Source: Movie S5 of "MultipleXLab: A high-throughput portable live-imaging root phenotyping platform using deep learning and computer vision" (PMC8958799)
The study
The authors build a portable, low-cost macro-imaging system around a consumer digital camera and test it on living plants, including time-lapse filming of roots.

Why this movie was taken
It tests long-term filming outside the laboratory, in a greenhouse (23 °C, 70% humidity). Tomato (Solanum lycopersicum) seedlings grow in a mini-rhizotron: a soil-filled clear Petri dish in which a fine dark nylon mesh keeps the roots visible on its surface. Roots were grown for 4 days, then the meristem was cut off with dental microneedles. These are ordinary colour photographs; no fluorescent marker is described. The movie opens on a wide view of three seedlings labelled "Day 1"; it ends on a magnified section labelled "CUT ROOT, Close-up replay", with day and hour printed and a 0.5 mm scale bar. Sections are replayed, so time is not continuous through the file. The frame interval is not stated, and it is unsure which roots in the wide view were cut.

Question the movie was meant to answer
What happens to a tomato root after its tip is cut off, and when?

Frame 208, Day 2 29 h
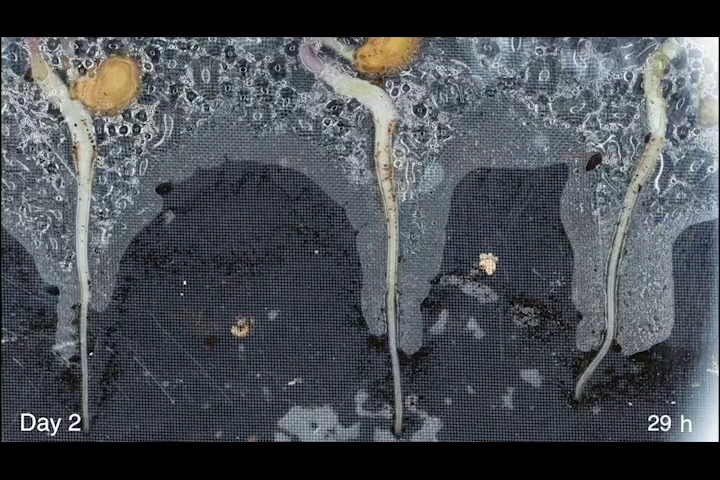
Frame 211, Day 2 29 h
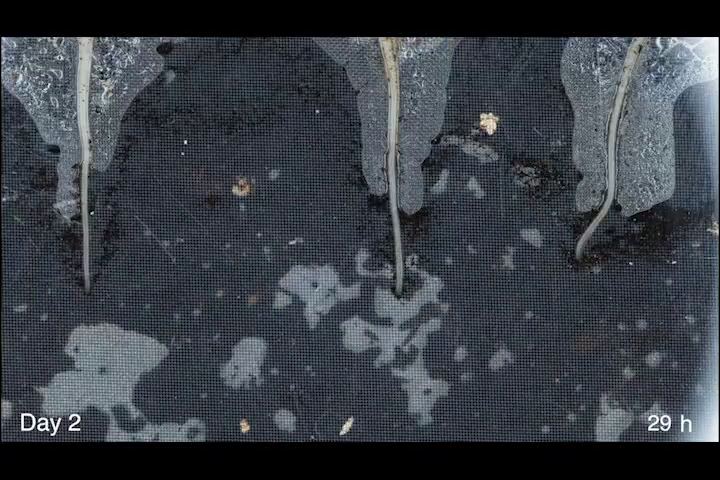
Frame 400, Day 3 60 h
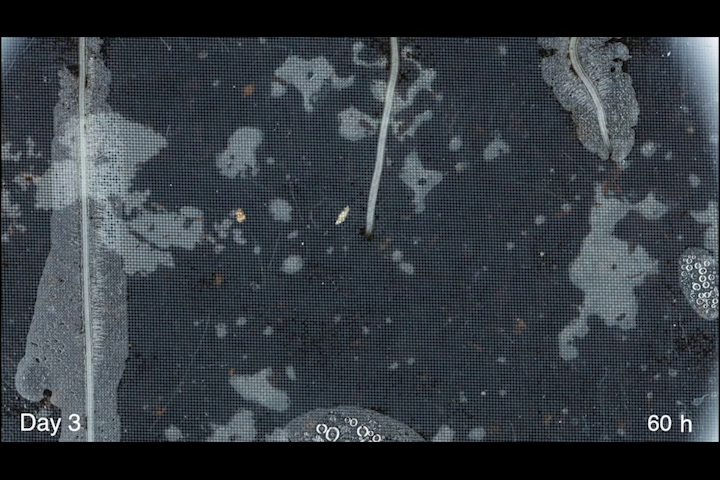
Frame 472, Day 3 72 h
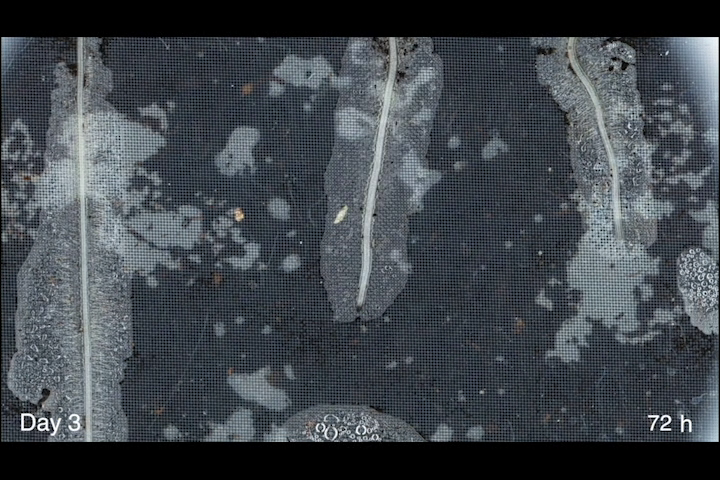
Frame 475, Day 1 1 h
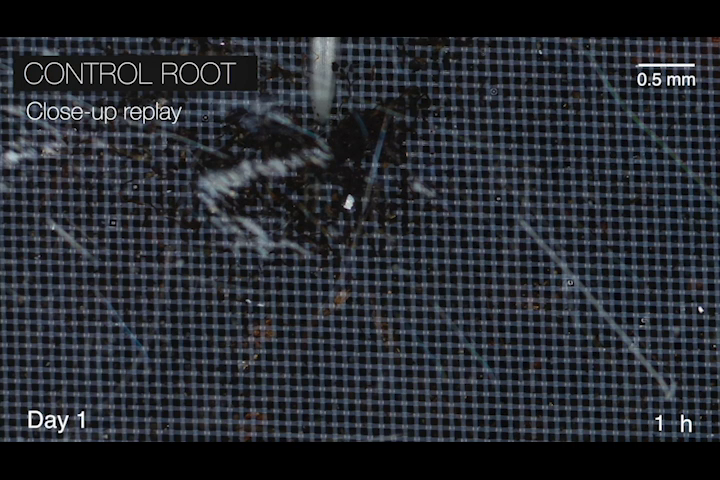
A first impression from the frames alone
Root-hair zone sits almost at the tip of the slow treated root, then a barer end may reappear as growth recovers. Seen: from about 42 to 60 h the right root's hair fringe and air pocket reach close to, or around, its very end. The faster control carries hairs well behind its tip. The right root speeds up after about 66 h, and its leading end looks less hairy by 64 to 70 h. Known: hairs form where cells stop elongating, so hair-to-tip distance reflects the combined length of meristem and elongation zone. Inference: differentiation moved toward the tip after injury and moved back as the meristem recovered. This would be an external sign of meristem loss and regeneration that needs no marker and works even when soil hides the apex. Alternative: slow growth in an air pocket alone brings hairs nearer the tip.

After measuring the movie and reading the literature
Hair-free root tip is short while growth is slow
In the one cut tomato root that could be measured, root hairs sat only 1-2 mm behind the tip while it grew slowly, and the bare end lengthened to almost 4 mm as growth sped up, which slow growth alone could largely explain; no uncut root slowed to the same speed was filmed to test this.

The test that would decide the matter, uncut roots slowed to the same speed, was not filmed in any movie I opened, so the cause stays open.

What is seen comes from 1 of 2 cut roots. The right-hand root, labelled as cut, carries its hairs nearer to its end than the one uncut root, and its bare end later lengthens. With the mesh as ruler, hairs began about 1.2-1.9 mm behind the tip at 36-46 h, 1.5 mm at 57 h, 2.2 mm at 61 h and 3.7 mm at 67-69 h. The control stood at 3.7 mm at 55-56 h. I read hair fronts in shuffled, partly masked strips, with an error of 5-10 px (0.25-0.5 mm).

Two parts of the description fail. Hairs never reached the tip: what wraps the end is an air pocket with condensation, and the control's tip has one too. And the bare zone grew steadily from about 57 h instead of reappearing after 66 h.

The proposed meaning is that differentiation moved toward the tip after injury and back again. Slow growth covers most of the data. The cut root grew at about 0.13 mm/h early, 0.25 mm/h at 56-64 h and 0.4-0.5 mm/h at 66-70 h; the control at 0.4-0.55 mm/h. At any spot, hairs became visible 5-10 h after the control's tip had passed, and about 5-13 h after the cut root's. Tissue was not younger at first hair in the cut root, as extra premature differentiation would require.

The fit is imperfect. The delay drifts upward in every segment, control included. From 46 to 57 h the distance fell although speed rose, and from 57 to 69 h it rose about 2.5-fold against a twofold gain in speed. These are near reading error but go against a pure speed rule.

Visibility is a further trap. When a pocket opened on the control's left side, hairs emerged along part of it over 4-5 h, beside a segment already hairy on its other side. The second cut root had no pocket until the end and no measurable fringe. In Movie S2 one uncut tomato lateral root carries hairs close to its tip.

The source reports regeneration at 45-50 h and, in what I read, no hair distances; I read the Fig. S2 legend but did not see its panels. Searches found related work, but I opened only one other paper. The shift is real in one root, apparently unreported, and largely expected for any slowed root.

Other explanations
1. Injury moves differentiation toward the tip and regeneration moves it back (first reader). About 18% as something beyond slow growth. For: direction and timing fit, regeneration is captioned at 48-52 h, and the late distance grew slightly more than speed. Against: tissue age at first hair is not shorter than in the control, and the second cut root gives no support (1 of 2).

2. Visibility or air-pocket effect: hairs are seen only where a pocket has been open for some hours. About 13% as the main cause, and certainly a contributor. For: on the control's left side a pocket opened at about 59-60 h beside a segment whose other side already had hairs; texture there rose from 10.0 to 15.0 (s 282-310) and from 10.6 to 14.4 (s 310-345) over about 4-5 h. Nearer the seed (s 195-225) it stayed near 12, so not every stretch showed the rise. The middle cut root has no pocket and no visible hairs until the end. Against: after about 53 h the right root's pocket always led the tip.

3. Condensation or mesh texture mistaken for hairs. About 4% for the whole effect, though it explains the impression of hairs around the very end at 52-60 h. Individual hairs are plain at 63-68 h.

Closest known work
OPENED: PMC12283381 (passages read): water at a wound sets callus or root fate in Arabidopsis and tomato explants. Same: tomato, wounding, wet versus dry. Differs: explants, not root tips, and no hair distance. It is the only paper opened besides the source PMC8958799 (passages read).
NOT OPENED, abstract openings only: PMC3620058, ammonium slows Arabidopsis roots and shortens meristem and elongation zone, the nearest in principle (shorter growth zone in a slower root), different species, treatment and readout. PMC5824961, identifying the start of the maturation zone in Arabidopsis roots, no injury mentioned. PMC5011479, Arabidopsis root-tip regeneration after excision under an electric field, no hair position mentioned. PMC13087494, review of root-tip regeneration.
LEFT AS NEW: a hair-to-tip distance series in one decapitated tomato root. No paper found reports this; the search covered open titles and abstracts only, so absence is weak evidence.

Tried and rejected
Automatic hair fronts from mesh-filtered texture: they found the control front but were confounded by condensation, water patches and the pocket rim in the cut root.
Automatic tip tracking by contrast: failed on the early segment. The second tracker jumped onto the pocket rim after about frame 257, and the control tip left the tracked line after frame 377. I used early tips read by eye, discarded the tracker's early distances, and discarded control distances after frame 377.
The printed scale bar was rejected in favour of mesh pitch.
The pocket edge was rejected as a stand-in for hairs because it also reaches the control tip.
S4 and S6 give no time series of hair position.

